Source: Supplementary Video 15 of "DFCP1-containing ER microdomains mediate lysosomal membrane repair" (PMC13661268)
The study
The authors damage lysosomes in cultured human cells, mainly with LLOMe, a compound that rapidly and specifically damages lysosome membranes, and follow the cell's response by live microscopy. One protein studied is DFCP1, an ATPase that binds the lipid PI3P and was already known from endoplasmic reticulum domains formed during starvation.

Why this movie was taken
It tests the part played by the lysosomal calcium channel TRPML1, using the inhibitor ML-SI3. U2OS cells carry DFCP1 tagged with mNeonGreen, shown in inverted grey (darker means more signal). Three fields side by side: left, LLOMe alone; middle, ML-SI3 alone; right, ML-SI3 + LLOMe (cells pre-treated with ML-SI3). Doses in the methods are 250 µM LLOMe and 50 µM ML-SI3. One image every 20 s for 30 min, DeltaVision OMX V4 microscope; each panel has its own min:s clock. The exact frame of LLOMe addition is not certain from the caption. Scale bar 5 µm.

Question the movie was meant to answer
How does the distribution of DFCP1 behave over time under each of the three treatments, and do the treatments differ?

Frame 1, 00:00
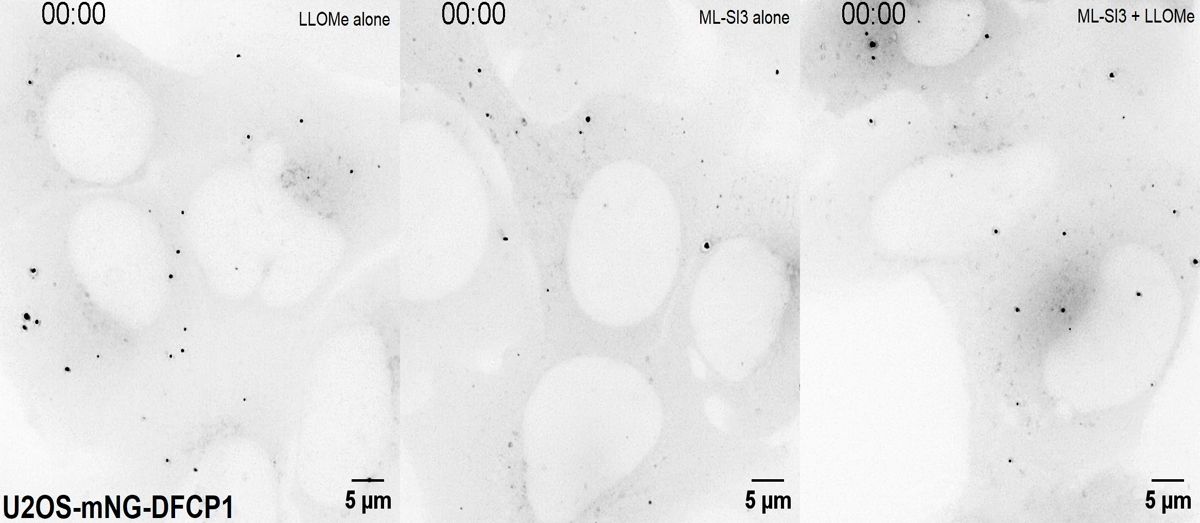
These are human U2OS cells in which DFCP1 reports where a PI3P-binding protein gathers on membranes. DFCP1 binds PI3P through its FYVE domains, associates with the ER through a separate region, and hydrolyses ATP. In starved cells it marks omegasomes, the PI3P-rich ER domains where autophagosomes form. Here the challenge is to lysosomes: LLOMe is processed by lysosomal cathepsin C into products that breach the limiting membrane. TRPML1 normally releases lysosomal calcium into the cytosol, and ML-SI3 blocks it, so the comparison asks whether any DFCP1 response to damage needs that channel's activity.

At 00:00 all three fields look close to rest. Most DFCP1 is spread through the cytoplasm, probably as a soluble and ER-associated pool, and is largely absent from the pale nuclei. It is denser beside some nuclei, where faint small puncta mingle with the haze, perhaps the Golgi region. Each field also has roughly 15 to 25 compact, intense dots, so a basal population exists before any damage. These could be basal omegasomes or lipid droplets (a known DFCP1 site); in another recording of this study, cells given the PI3P-kinase inhibitor SAR405 have almost no such dots but keep the perinuclear haze, so the dots probably need PI3P and the haze does not. Channel block alone has not obviously redistributed DFCP1.

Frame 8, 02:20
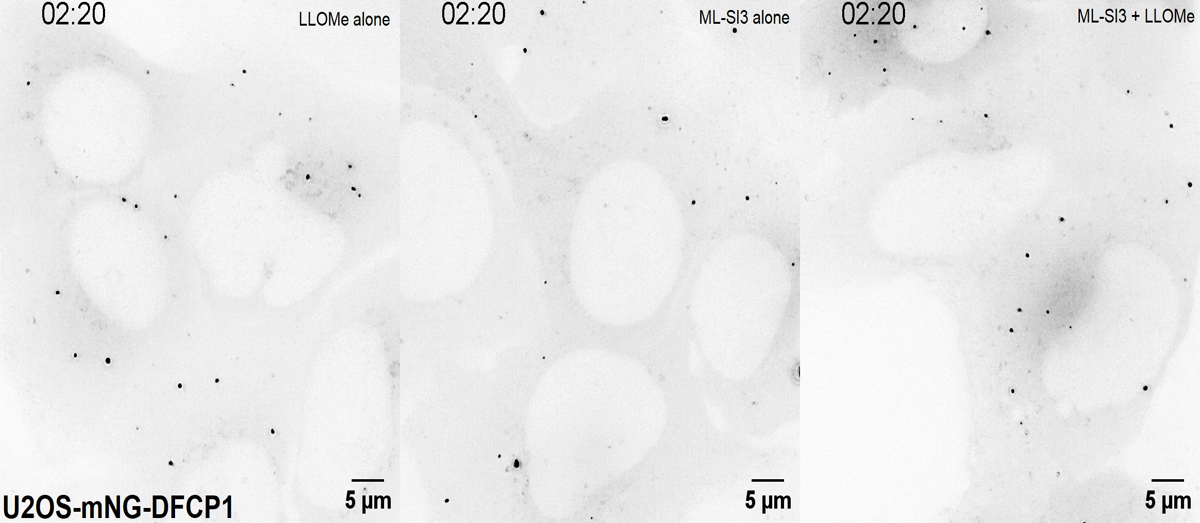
DFCP1 has not been broadly recruited to vesicles in any condition by 02:20, so either damage signalling has not yet built up or LLOMe has yet to arrive. Most of the protein stays diffuse in the cytoplasm, and the perinuclear haze persists in the pre-treated LLOMe cells.

The basal DFCP1 sites are themselves active. Most creep about half a micrometre in 20 s, with occasional jumps of several micrometres, under all treatments. More tellingly, some fill with DFCP1: with ML-SI3 alone, a faint spot beside the lower nucleus grows several-fold between 00:40 and 02:20, and with LLOMe alone a dot beside the lobed nucleus brightens about six-fold from 01:00. In the same period a large dot by another nucleus in the ML-SI3 field appears as two smaller dots at 01:40, then is lost, by release or by leaving focus. Gathering and loss within minutes fits PI3P-rich domains such as basal omegasomes better than inert aggregates; lipid droplets remain possible.

The faint ring-like and reticular outlines beside the lobed nucleus with LLOMe alone were there at the start and have not changed, so they are not a response.

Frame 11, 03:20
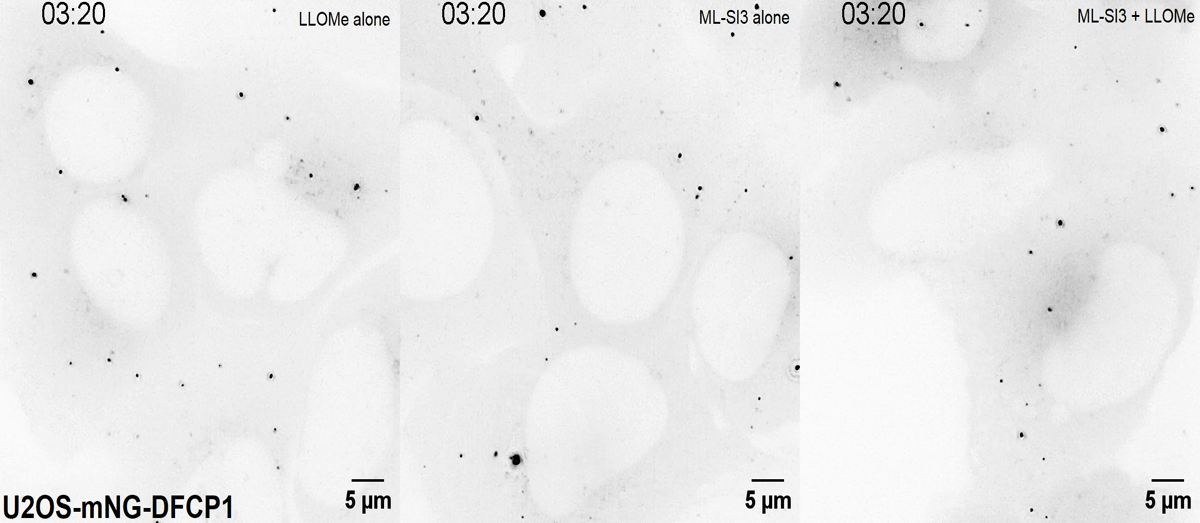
DFCP1 still shows no recruitment to damaged lysosomes in any condition. It remains a diffuse cytoplasmic pool with scattered compact dots, and the pre-treated LLOMe cells keep their haze beside the kidney-shaped nucleus. Either LLOMe has not arrived or any breach has not yet produced a PI3P-dependent response.

Basal sites keep filling. With TRPML1 blocked alone, the spot beside the lower nucleus nearly doubles again to become a large, intense cluster by 03:20, so neither lysosome damage nor TRPML1 activity is needed for DFCP1 to accumulate at a site. With LLOMe alone, the dot beside the lobed nucleus also grows, while a smaller one next to it fades. In the pre-treated LLOMe cells several dots are missing at 03:20 and the fine puncta blur, so a focus shift in that field, rather than DFCP1 release, probably explains their loss.

Also with ML-SI3 alone, one dot appears to jump about 5 µm in 20 s and then slow, which would suit a motor-carried body.

The ring-like outlines with LLOMe alone are no clearer than before, giving no support to early recruitment around vesicles. No treatment difference can yet be assigned to damage or TRPML1.

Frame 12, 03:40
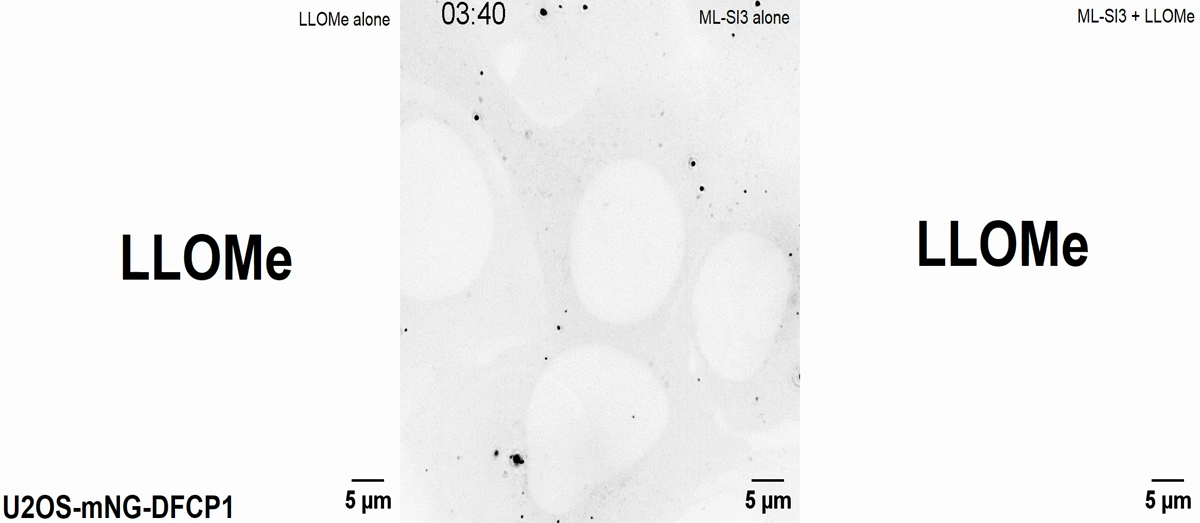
LLOMe probably reaches the cells about now: a card naming it interrupts both LLOMe fields between their 03:20 and next images. What came before is therefore most likely the behaviour of undamaged cells, with TRPML1 already blocked in the pre-treated field. The perinuclear haze, the ring-like outlines, and the dots that move, fill and fade are baseline features against which any damage response should be judged.

The cells given ML-SI3 alone remain visible and carry on as before. DFCP1 stays mostly diffuse and excluded from nuclei, the large cluster beside the lower nucleus has stopped growing but persists, and only a few compact dots shift. Channel block by itself still triggers no broad recruitment.

In other work, LLOMe must reach lysosomes and be converted by cathepsin C before membranes fail, which takes seconds to minutes, so DFCP1 recruitment could lag behind addition.

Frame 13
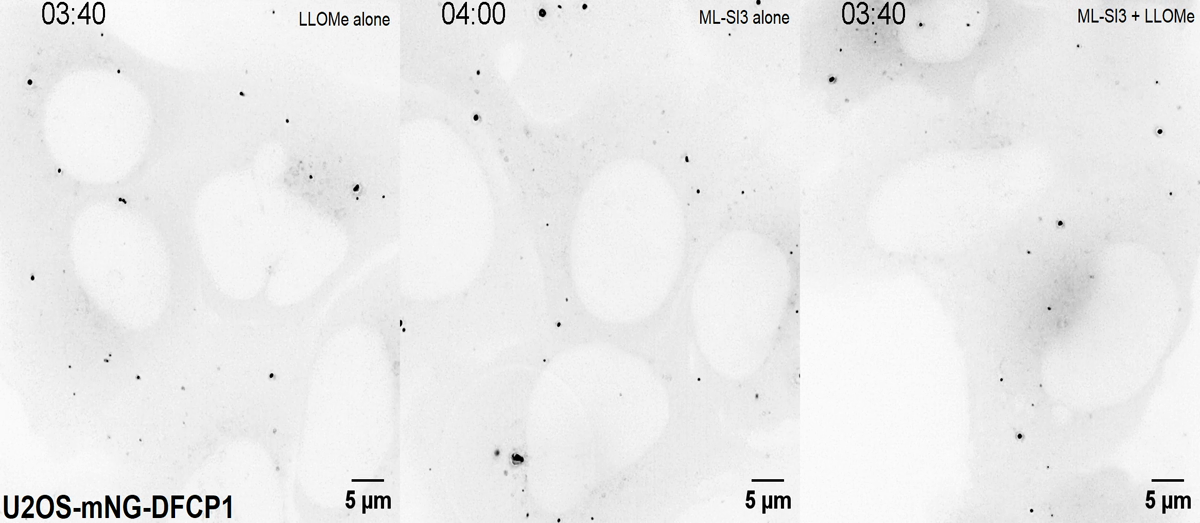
DFCP1 has not yet responded to LLOMe in this first view after the card, at 03:40 on both LLOMe clocks. It is still mostly diffuse in the cytoplasm and excluded from nuclei. Faint puncta and ring-like outlines beside the lobed nucleus with LLOMe alone, and the haze beside the kidney-shaped nucleus in pre-treated cells, resemble what was there before addition, and the number of compact dots has not risen in either field, so nothing yet counts as recruitment to damaged lysosomes. Uptake, cathepsin C processing and local PI3P or calcium signalling probably still lie ahead, though damage could have begun without DFCP1 reporting it.

The cells with TRPML1 blocked alone, now at 04:00, also hold steady: the large cluster stays by the lower nucleus while a few compact dots drift. The inserted card leaves the two LLOMe fields 20 s behind ML-SI3 alone, so treatments should be compared by their own clocks.

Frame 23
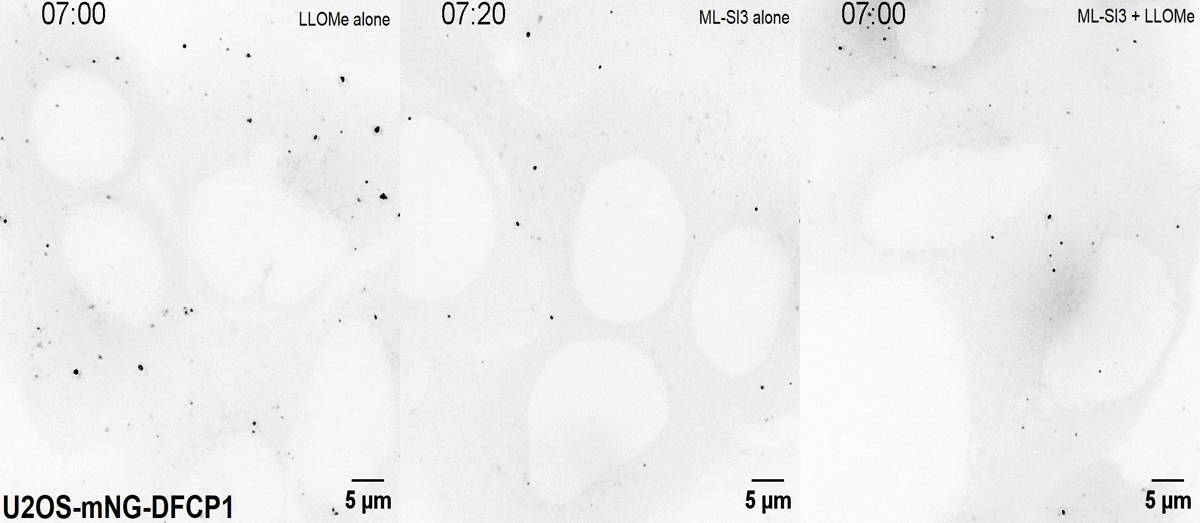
DFCP1 is starting to respond to LLOMe when TRPML1 is free to work. With LLOMe alone, faint small puncta become more numerous in the peripheral cytoplasm from about 05:20, under two minutes after the card, and compact dots have roughly doubled by 06:20. The focal plane shifts slightly by 07:00, blurring the lobed nucleus, but the doubling came before that, so dots drifting into view cannot account for it. This fits PI3P-bearing membranes gathering DFCP1 within minutes of damage, though I cannot tell whether these are lysosomes, ER domains or droplets.

Pre-treated LLOMe cells show no such gain: the haze beside the kidney-shaped nucleus persists with only a few mobile dots. This hints that TRPML1 activity matters, though it is too early to separate block from delay.

With ML-SI3 alone, the large cluster by the lower nucleus sets off at about 05:00, apparently travelling some 17 µm in a minute, which suggests motor-driven transport. It shrinks as it goes, appears as smaller dots and is gone by 07:20. A basal DFCP1 site can thus fill and empty in about six minutes without LLOMe; loss from focus may contribute. No broad new recruitment appears.

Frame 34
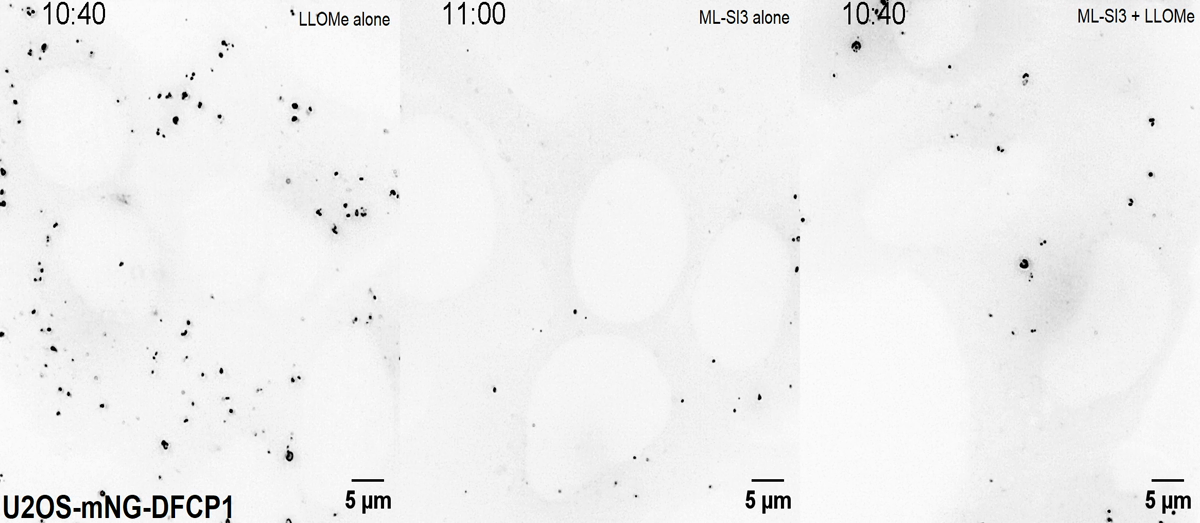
DFCP1 is now clearly moving from its diffuse pool onto discrete membranes in cells given LLOMe alone, about four to seven minutes after addition. Puncta build up steadily from 07:40, and by 10:40 the field holds more than twice as many as at 07:00 and about five times the number before LLOMe. They persist between frames and arise in several cells, so focus drift cannot explain the gain. The cytoplasm pales, but it pales at least as much with ML-SI3 alone, where nothing is recruited, so this is mainly bleaching and does not show depletion of the diffuse pool. Larger bodies also appear as rows or groups of smaller dots, one at 10:00 with a thin tail, suggesting separation or tubulation. PI3P made on or near damaged lysosomes is a plausible trigger, but no lysosome marker confirms the site here.

Pre-treated LLOMe cells respond too, later and on far fewer structures: from about 09:00 a spot near the kidney-shaped nucleus intensifies, and others enlarge. TRPML1 block therefore looks like weakening or delay, not abolition. In other cells, activating TRPML1 is enough to raise PI3P and DFCP1 puncta through a calcium-dependent kinase and VPS34 (PMC6904751), so such a route could act here. ML-SI3 alone gives only sparse, shifting dots.

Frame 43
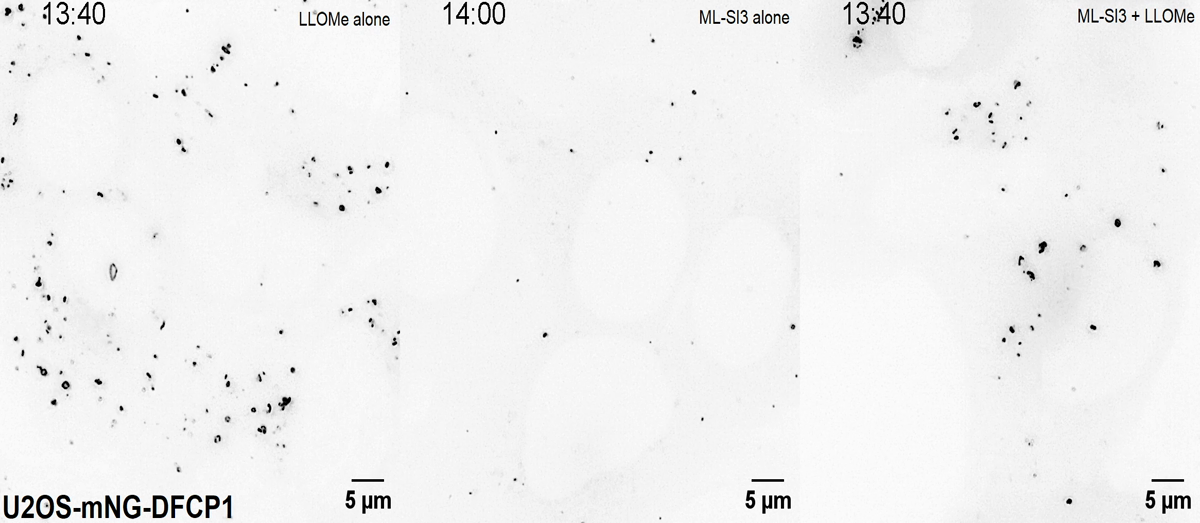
DFCP1 is now spreading along expanding membranes in cells given LLOMe alone, rather than only gathering at new dots. The clearest case lies over a nucleus: a compact dot at 10:40 opens into a small ring by 11:40 to 12:20, then elongates to about 2.5 µm by 13:40. Its total DFCP1 signal more than triples on the way, so protein is still being added as the ring grows. Many dots in the cytoplasm below it also resolve into smaller rings, while overall dot number is near a plateau. Omegasomes open into rings in starved cells, but typically reach only about 1 µm (PMC9562894), so this one is unusually large if it is an ER domain; it could equally follow the surface of a swollen or deforming damaged lysosome. In this study's LAMP1 recording, DFCP1 does curve around a lysosomal vesicle. Such growth argues against lipid droplets or aggregates here.

Pre-treated cells also reach their strongest response, at about 13:20. A patch of faint puncta in one cell strengthens into a distinct cluster, and the spot near the kidney-shaped nucleus opens into a ring around 12:20, then breaks into an arc by 13:40. Individual sites are about as bright as with LLOMe alone, but only about a third as many have formed, so TRPML1 block looks like both delay and fewer sites. ML-SI3 alone still gives only scattered dots.

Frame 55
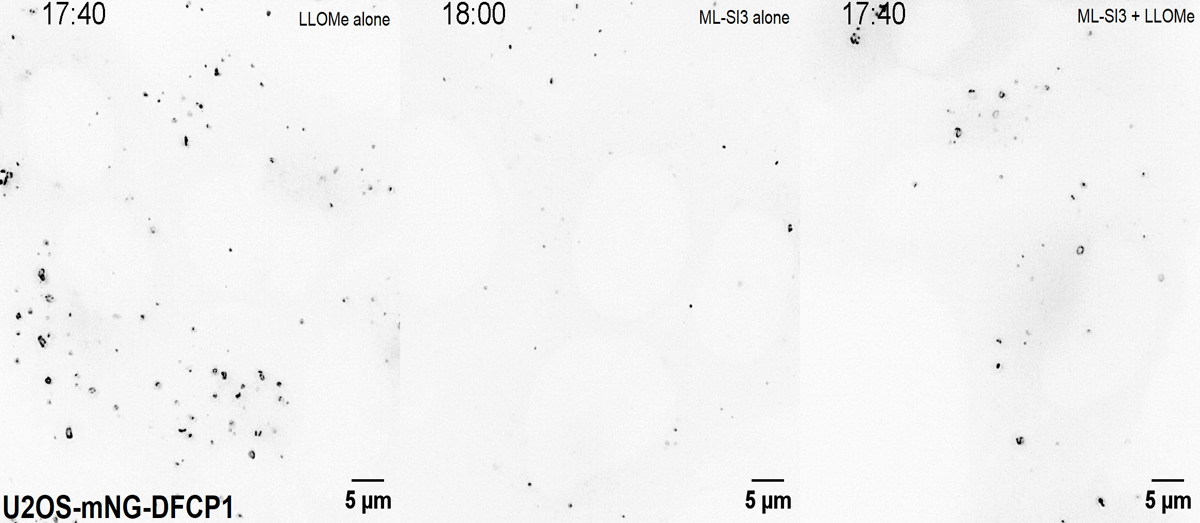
DFCP1 is now leaving membranes faster than it gathers on new ones, so the response to LLOMe alone has passed its peak. Dots and rings dim and thin out across several cells, most noticeably after 15:40. Bleaching exaggerates the fall but does not explain it, because the sparse dots with ML-SI3 alone do not decline once bleaching is allowed for. The ring over the nucleus shows one full cycle: still open at 14:20, it narrows by 15:00, draws into a small loop with a faint tail at 15:40, leaves a dot and thread at 16:20, and is gone by 17:00, about seven minutes after it first appeared as a dot. Other rings still open near the same nucleus, so initiation continues. In starved cells omegasomes last about five and a half minutes on average, and DFCP1's ATPase activity helps constrict them (PMC10329651); a similar process is plausible here, as is PI3P loss from repaired lysosomes.

Pre-treated cells also decline from a much smaller peak. Many of their dots become fainter rings, and one small ring by the kidney-shaped nucleus stays open from about 15:00 to 17:40. ML-SI3 alone remains sparse.

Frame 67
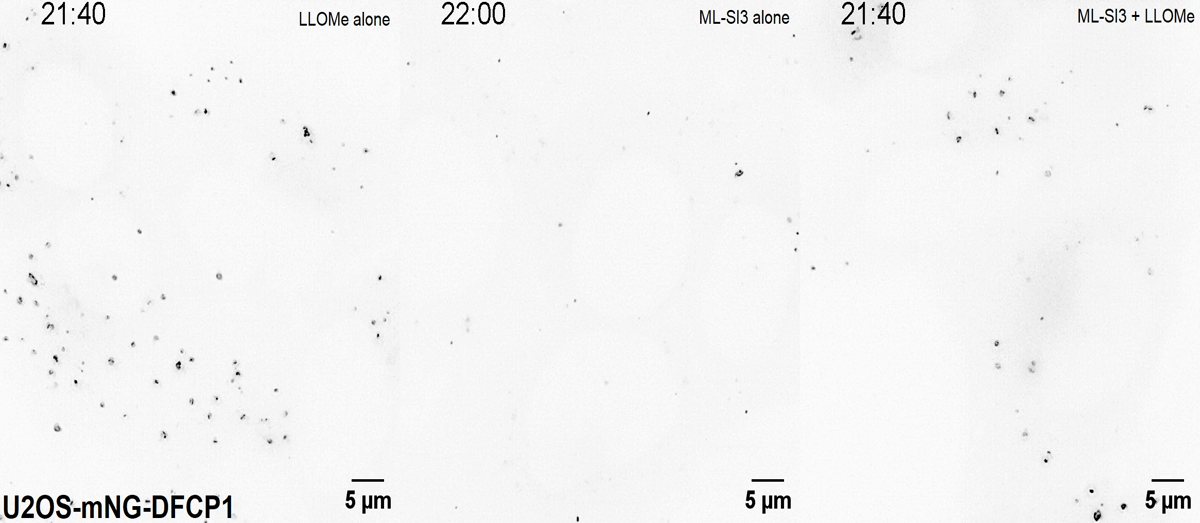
DFCP1 is now cycling on and off membranes in cells given LLOMe alone, with new sites partly replacing those that end. Near the cell edge, a ring already open at 17:40 widens to about 2 µm by 19:20, breaks up by 19:40, is two faint pieces at 20:00 and has vanished by about 21:00. It does not draw in to a bright dot, so DFCP1 here seems to leave a ring that fragments, unlike the one that narrowed to a dot and thread. A separate dot beside it brightens meanwhile and starts to hollow at 21:20. A dot over a nucleus, clear from about 19:20, grows slowly and begins to show a hollow centre by 21:40, and a group beside the lobed nucleus stretches into a beaded, bent line at about 20:20 before gathering again. Large rings are fewer and signals weaker, but dots remain numerous. Continuing PI3P production, perhaps from ongoing damage, could sustain this turnover.

In pre-treated cells, the upper cluster fades until about 19:40, then regains distinct dots. The ring by the kidney-shaped nucleus, still open at 20:00, collapses to a spot at its rim by 21:00. TRPML1 block therefore seems to limit how many sites form, or when, more than whether a site can expand and close. ML-SI3 alone shows only isolated structures, probably basal.

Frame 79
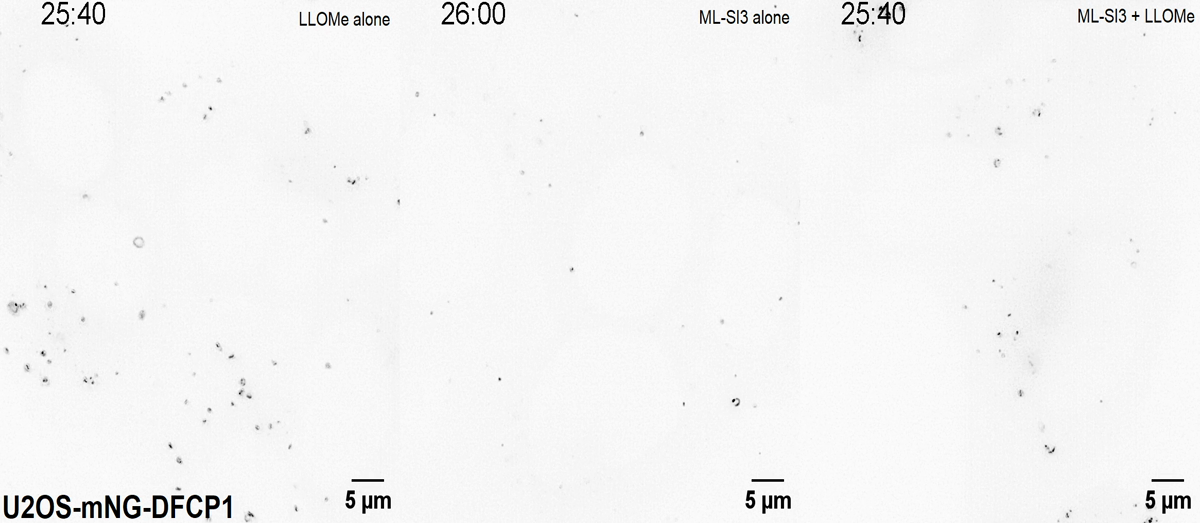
DFCP1 sites are now ending faster than new ones form in the cells given LLOMe alone. Dots thin out markedly after about 23:00, most clearly in the cytoplasm below the nuclei, and about a third are lost over these four minutes even when bleaching is allowed for. Falling PI3P as lysosomes are repaired is a plausible cause.

Timing is set locally: two dots over the same nucleus both open into small rings by 22:20 to 23:00, but one closes to a dot by 23:40 and is gone by 24:40, while the other widens to about 2 µm by 25:40. From 23:40 the widening ring's outline pales while its total DFCP1 signal stays nearly constant, as if a fixed amount of protein were spread over more membrane.

In pre-treated cells, the upper cluster fades again, although a small ring is present there at 25:40; dots elsewhere hold on, and the gap narrows mainly because the LLOMe-alone cells lose sites. With ML-SI3 alone, a dot appears around 23:20 and is a ring by 24:00, still open at 26:00, so basal sites can also open without LLOMe. Ring shape alone therefore does not report damage; the number of sites is more informative.

